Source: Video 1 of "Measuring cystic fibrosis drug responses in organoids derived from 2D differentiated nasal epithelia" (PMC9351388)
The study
The authors grow human airway organoids in 3D Matrigel and develop a live-imaging assay of CFTR (the anion channel defective in cystic fibrosis), to test CFTR-modulating drugs on cells from individual donors.

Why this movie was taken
It documents the assay in the earlier type of culture, healthy-control nasal-airway organoids passaged serially by mechanical disruption, for comparison with organoids made from differentiated 2D epithelial layers. Organoids are stained with calcein green AM (green, labels live cells) and given forskolin, a drug used to activate CFTR (5 µM in the matching still figure). The assay measures the total area of labelled organoids in a well. Single panel, confocal, 2.5x or 5x objective, 37°C. The assay is normally imaged every 15 min for 2 h; the movie has 13 frames, so its exact interval is uncertain. No clock or scale bar is visible.

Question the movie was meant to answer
How do the organoids in one culture behave over time after forskolin, and how do individual structures compare?

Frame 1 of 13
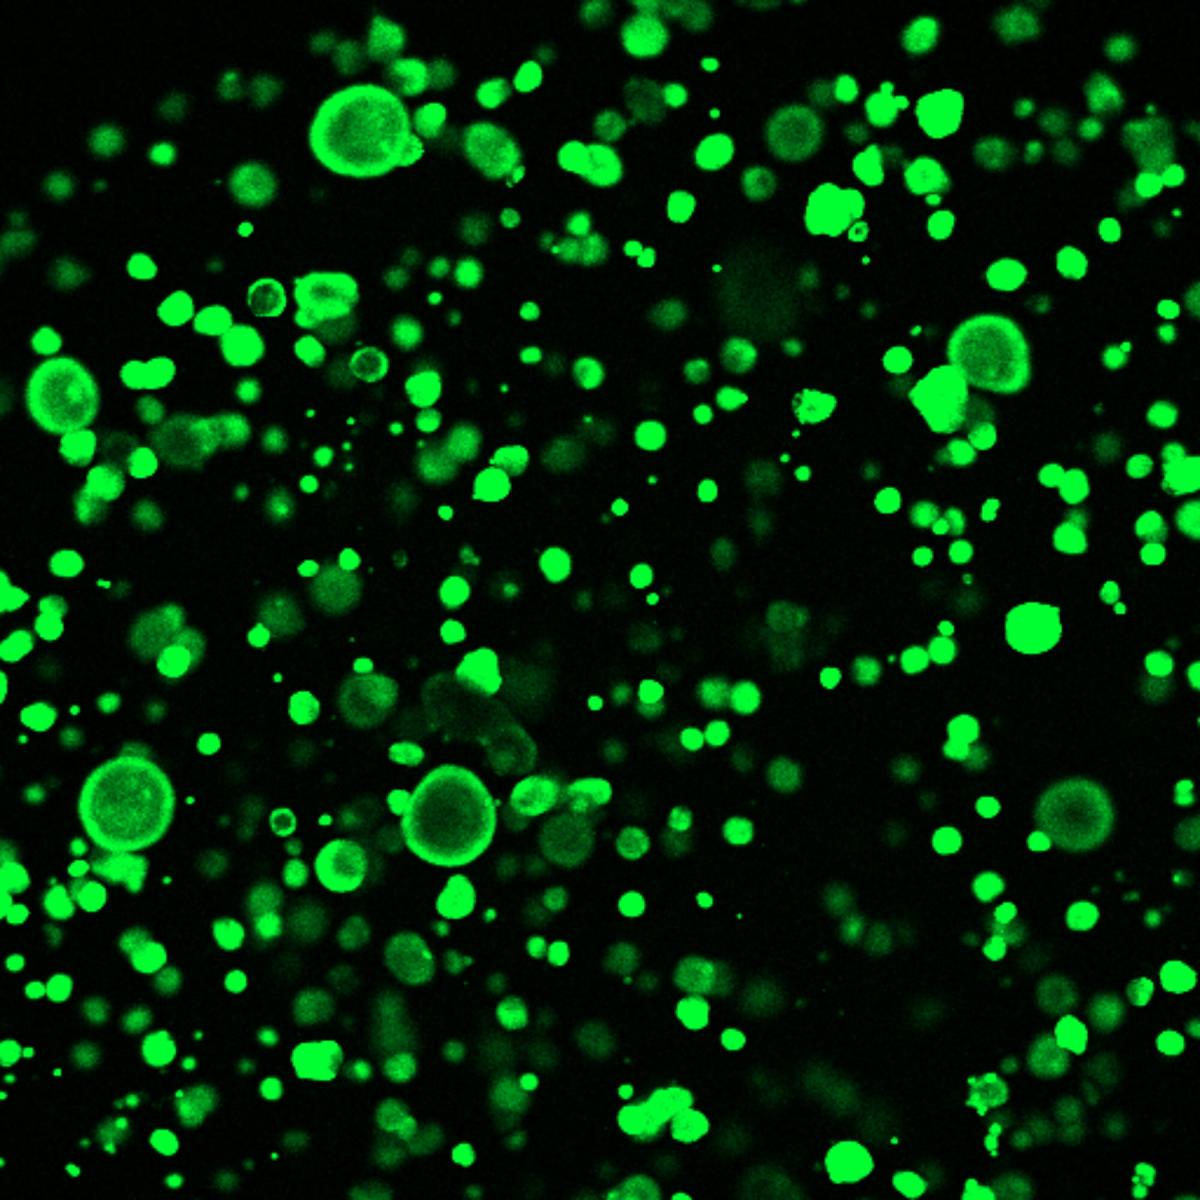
These airway organoids are clusters of nasal epithelial cells embedded in Matrigel, and living cells trap calcein after their esterases cleave the dye. In a well-formed cyst, a polarized epithelium seals a lumen, usually with CFTR on the apical, lumen-facing membrane. Forskolin activates adenylyl cyclase; the resulting cAMP drives PKA to phosphorylate CFTR and promote its opening. Chloride and bicarbonate then leave the cells for the lumen, sodium and water follow, and the cyst should swell. The assay uses that expansion as an indirect readout of CFTR function, so it needs a sealed lumen and a wall that can stretch as well as the channel itself.

At this starting point the culture is very mixed. A handful of large cysts already hold a lumen, seen as a labelled cell wall around a dimmer interior, and a few small ones show the same ring. Far more structures are compact and uniformly bright, so they are probably solid clusters or have lumens too small to resolve, although saturated signal could hide a cavity. Mechanical passaging into uneven fragments probably contributes to this range. The fainter, blurred bodies mostly lie outside the focal plane, so their dimness does not indicate death. One frame cannot show whether secretion has begun; it sets the baseline for each structure.

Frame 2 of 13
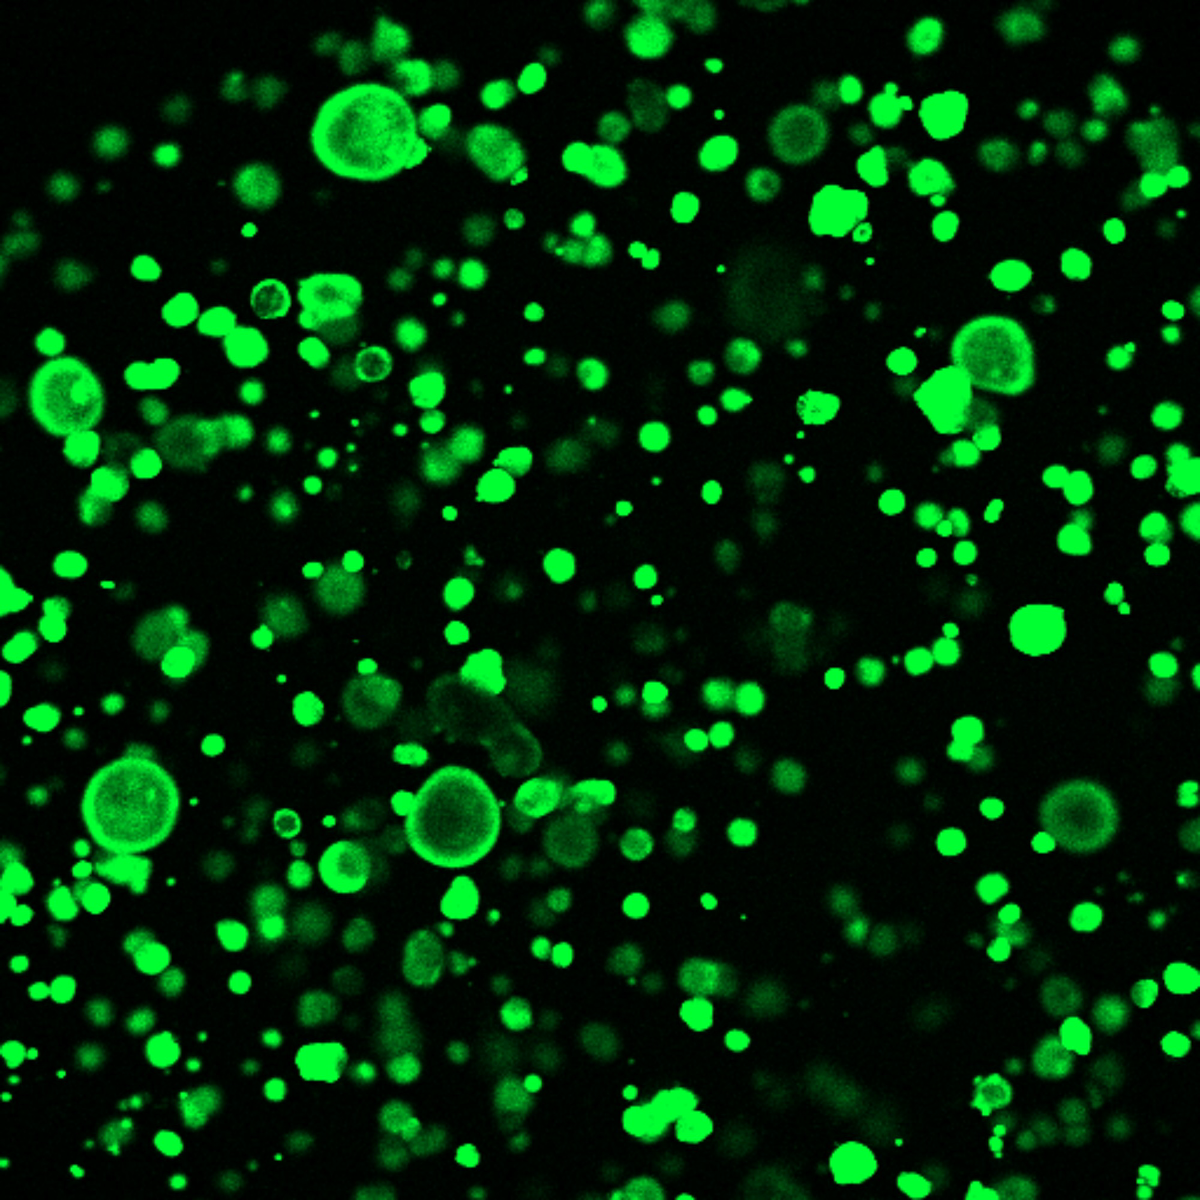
The most responsive epithelia are just beginning to add fluid to their lumens. The large cyst near the top edge widens by about 5%, the thin, faint ring at upper right by about 4% and the left-edge cyst by about 3%, while the central, lower-left and right-hand cysts change by about 1% or less. Volume grows with the cube of diameter, so for spheres these small steps are roughly 9–17% more fluid-filled volume in the first three. The compact clusters keep their size, so the growth is not a general change of scale or brightness, and the whole culture has shifted together, which is drift rather than a response. CFTR is probably opening, since cAMP signalling usually takes only minutes, but water must accumulate before slower cysts visibly move.

One oval organoid below the central cyst moves relative to its neighbours and ends more upright. It is probably loosely held in the gel; beating cilia could turn it, but they cannot be seen here, and passive settling would fit too.

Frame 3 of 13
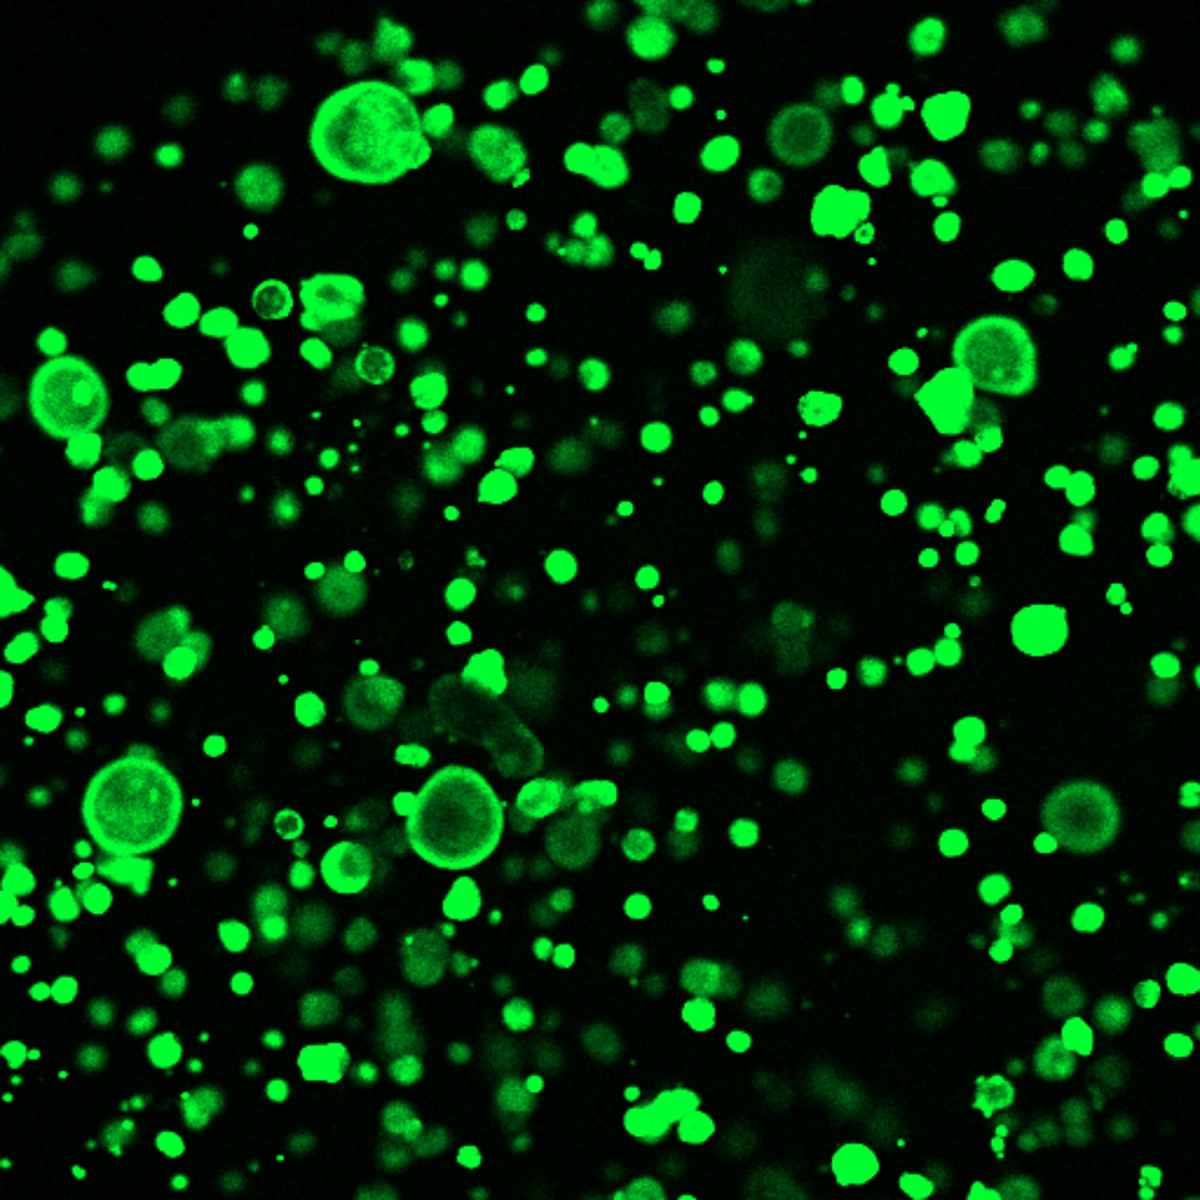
The best-formed cysts are now swelling faster, which fits fluid accumulating in sealed lumens. The top, left and upper-right cysts each widen by about 5–7% in this one interval; their outlines move outward on all sides while neighbouring compact clusters keep their size, so neither drift nor a general change in brightness explains it. If the cysts are near-spherical, that is perhaps 15–25% more volume. CFTR-driven chloride and bicarbonate secretion, with water following by osmosis, is the probable cause, though no unstimulated or CFTR-inhibited control is shown.

The response is uneven. The central and lower-left cysts gain only 2–3%, the right-hand cyst 1–2%, and the lower-right one does not change. Differences in apical CFTR, leakiness or wall stiffness could each contribute. A small ring above and to the right of the left cyst also widens by about 5%, so small size does not prevent filling. The compact clusters probably lack a lumen large enough to fill visibly.

The oval organoid below the central cyst now looks broader and rounder, more likely from continued turning than swelling.

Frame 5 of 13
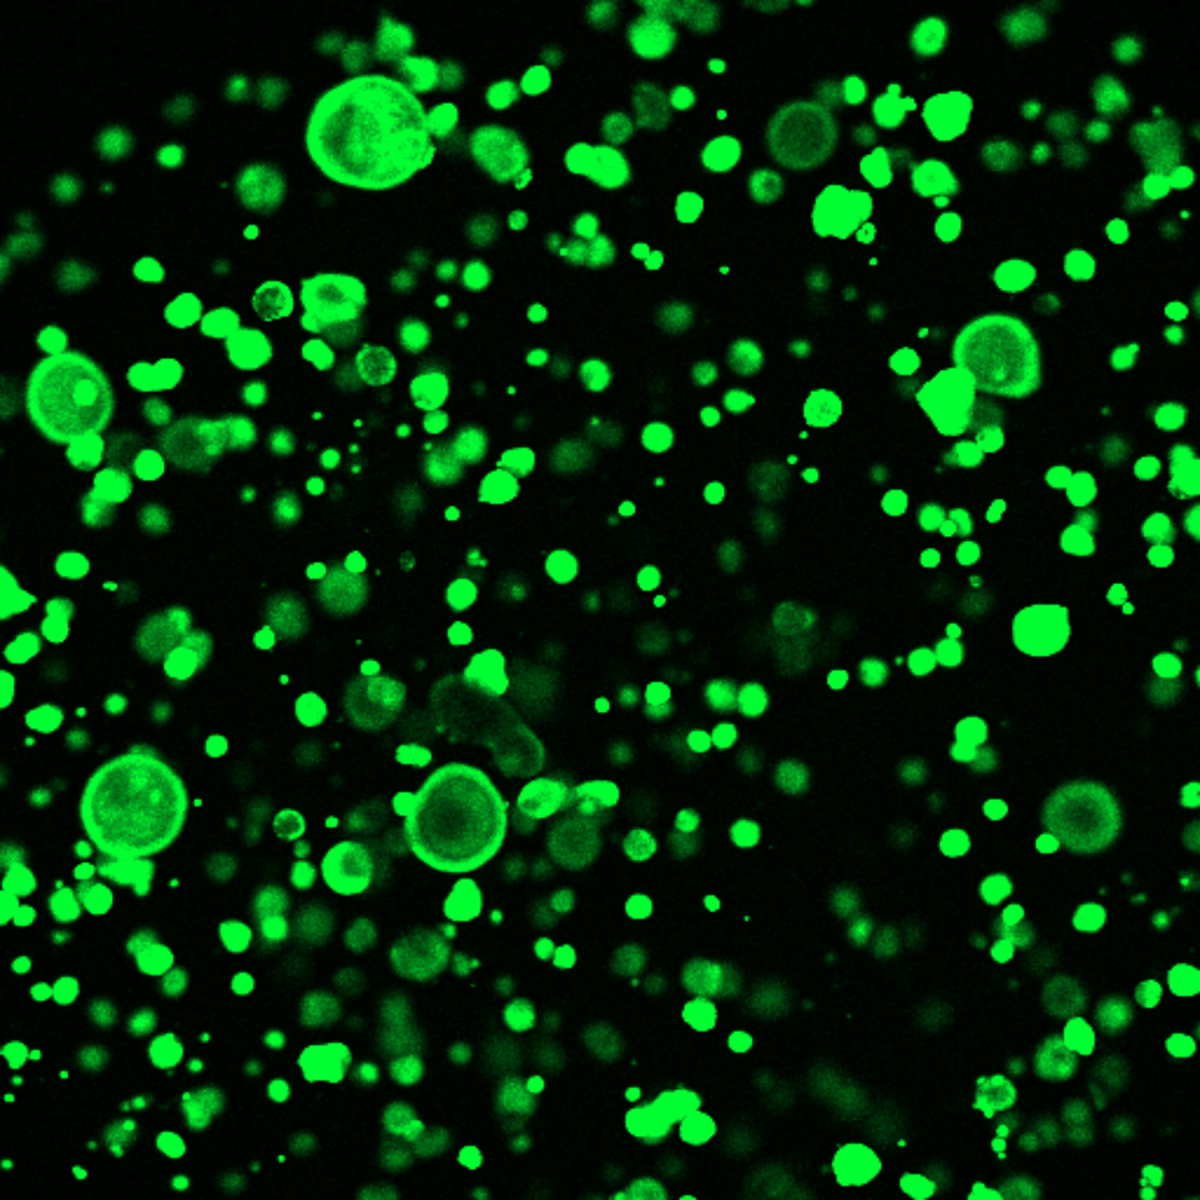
Forskolin-responsive cysts keep filling at a fairly steady pace. The top cyst widens by about 11% over these two intervals, and the left cyst and the thinner ring at upper right by about 10%. For spheres, that is roughly a third more volume. The lower-left and central cysts add about 5–6% and the right-hand cyst beside a compact cluster about 4%, so they are slower responders, not failures. Sustained CFTR-driven secretion, with sealed junctions holding the fluid, best explains growth that continues without visible leakage. The lower-right cyst barely changes. The small ring to the right of the left cyst has grown again, by roughly 5%. Compact clusters still do not enlarge, so their bright area would dilute the whole-well response.

One large, very faint body vanishes within a single interval while its neighbours stay in focus. It probably moved out of the optical section or collapsed.

The oval organoid below the central cyst now lies lengthwise sideways. This repeated turning makes simple settling less likely, though its driver, outward-facing cilia or crawling cells, remains unseen.

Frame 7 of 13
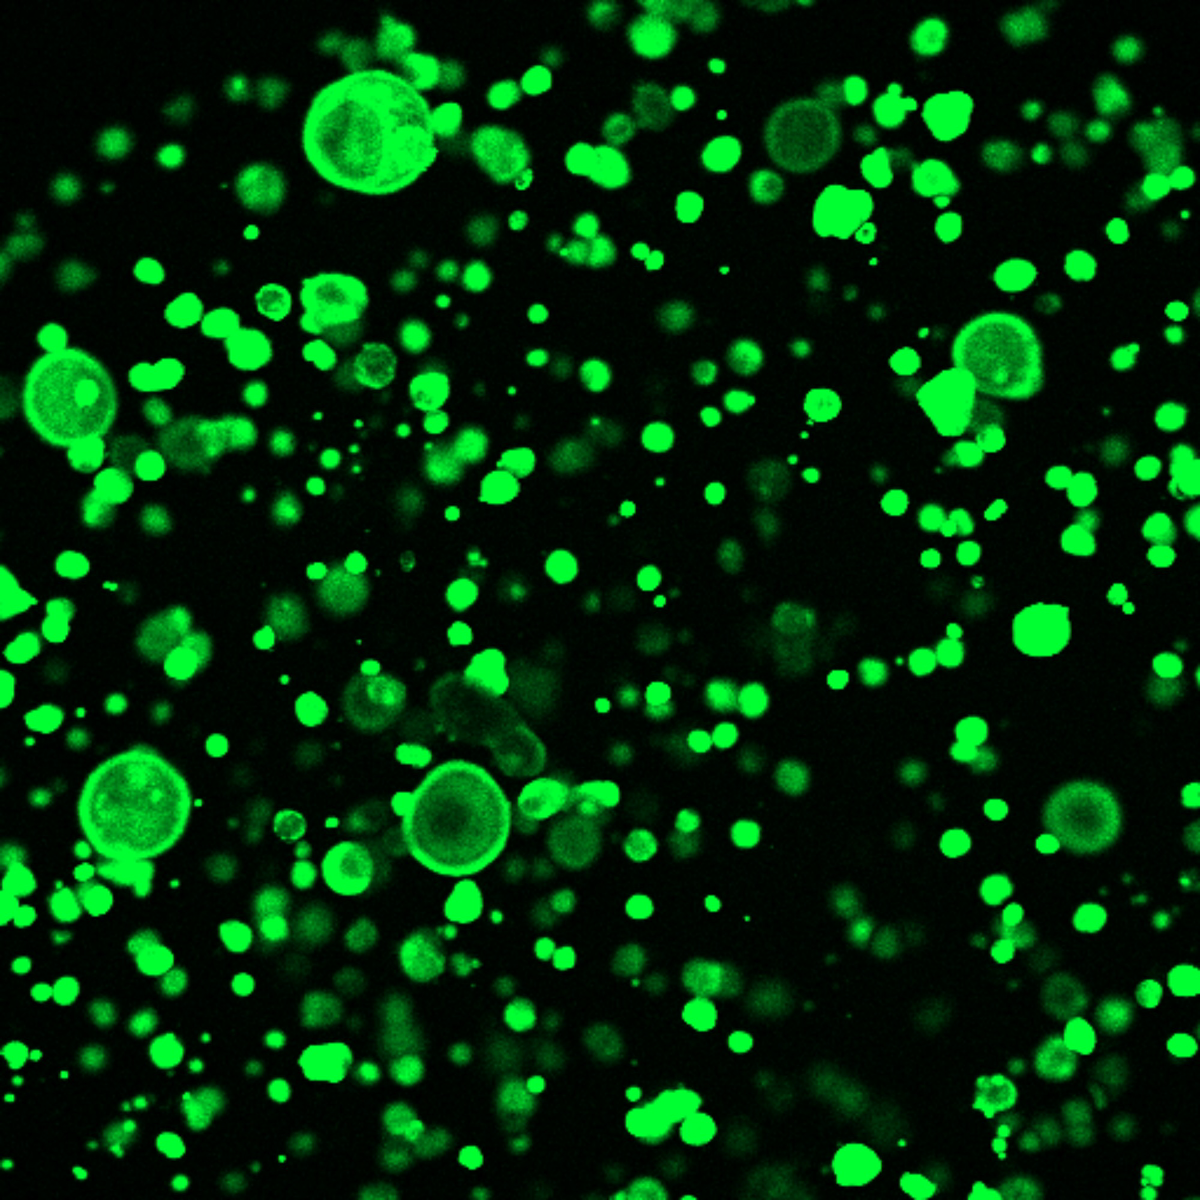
The swelling cysts are still secreting into closed lumens, but one small ring abruptly loses volume. The top, left and upper-right cysts widen by about 7–8% over these two intervals, the central and lower-left ones by about 5% and the right-hand one by about 4%. The top three gain smaller percentages than before, but a fixed amount of fluid widens a bigger cyst less: the left and upper-right cysts' estimated volume gain per interval is nearly unchanged, so fading CFTR activity is not needed to explain it. The lower-right cyst still does not grow.

The upper of the two small rings near the left cyst shrinks by about 10% in diameter in the first interval, and its wall and interior brighten together. A brief leak or rupture that let fluid out, allowing a stretched wall to thicken, would fit this; contraction or turning could contribute. The large cysts show no such drop. Its neighbour, the small ring to the right, instead widens by roughly 5%, so small rings can also fill.

The oval organoid below the central cyst turns upright and then shows a smaller, brighter, nearly round face, with no lasting enlargement, supporting rotation over swelling.

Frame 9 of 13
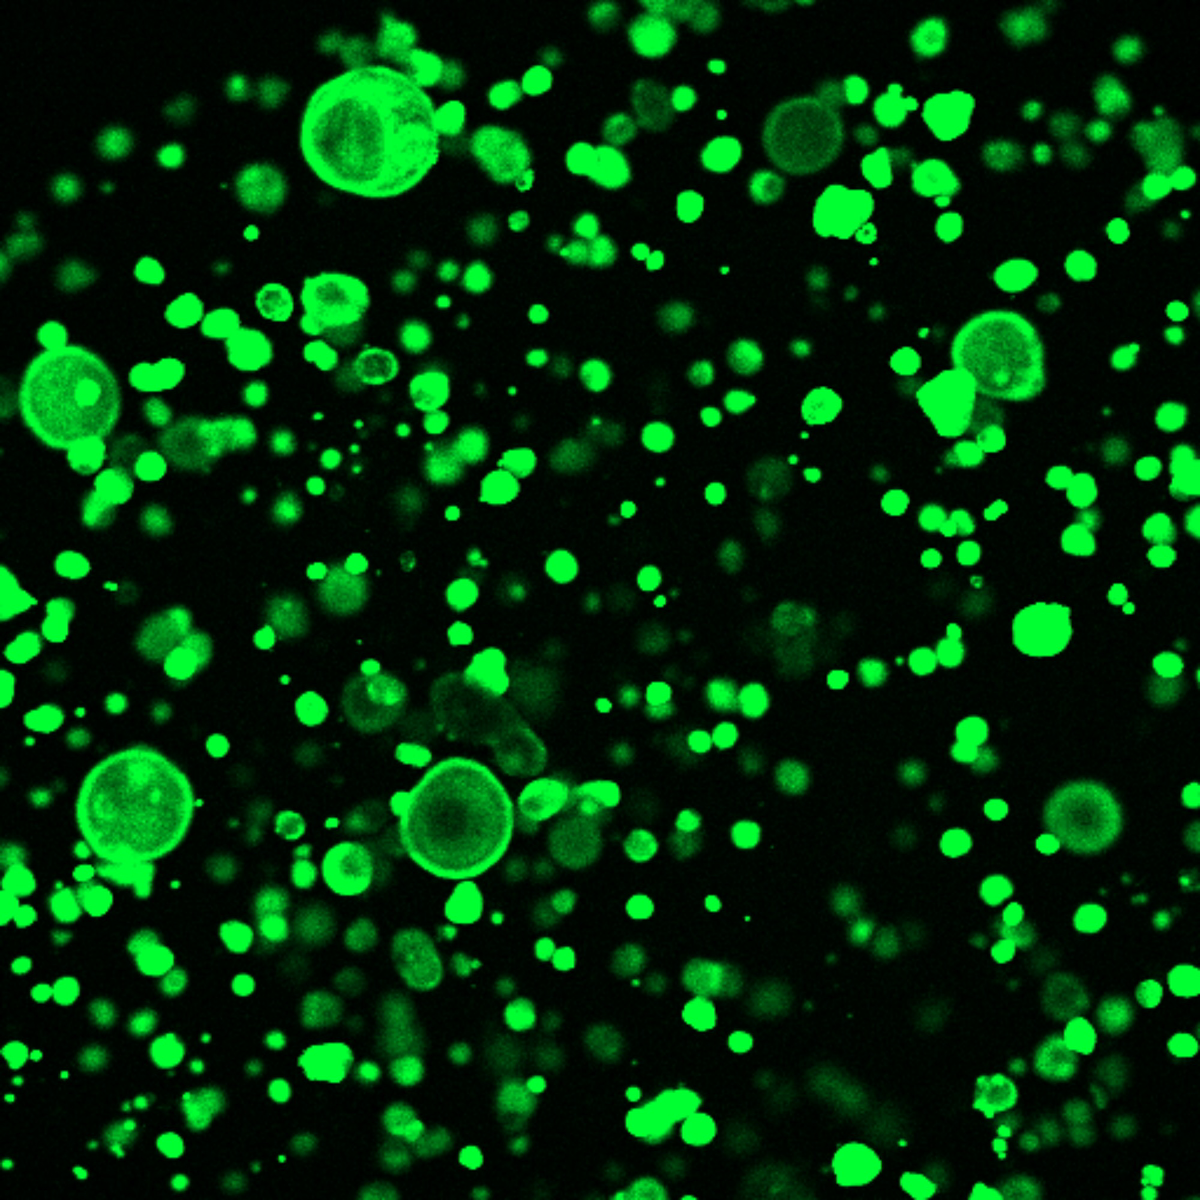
The responsive cysts are still secreting more fluid than they lose, and none has reached a plateau. The left cyst widens by about 6% over these two intervals, the top, upper-right, central and lower-left ones by about 5%, and the right-hand one by about 4%, so fast and slow responders now gain at similar percentages. For the left, central, lower-left and right-hand cysts this is about the same added volume as before; the top and upper-right cysts add somewhat less. CFTR probably remains active, with wall and gel tension not yet high enough to stop filling. Intact, rounded outlines show that the large epithelia accommodate the added volume without visible rupture. The lower-right cyst gains almost nothing, and compact clusters stay the same size.

The small ring that shrank earlier widens again slowly, which fits a wall that has resealed around a secreting lumen. The other small ring, to its right, goes from round to a flattened oval in the second interval and loses about 8% of its outlined area; it may have turned or partly deflated. The oval organoid below the central cyst swings sideways and then upright again, so its rotation probably continues.

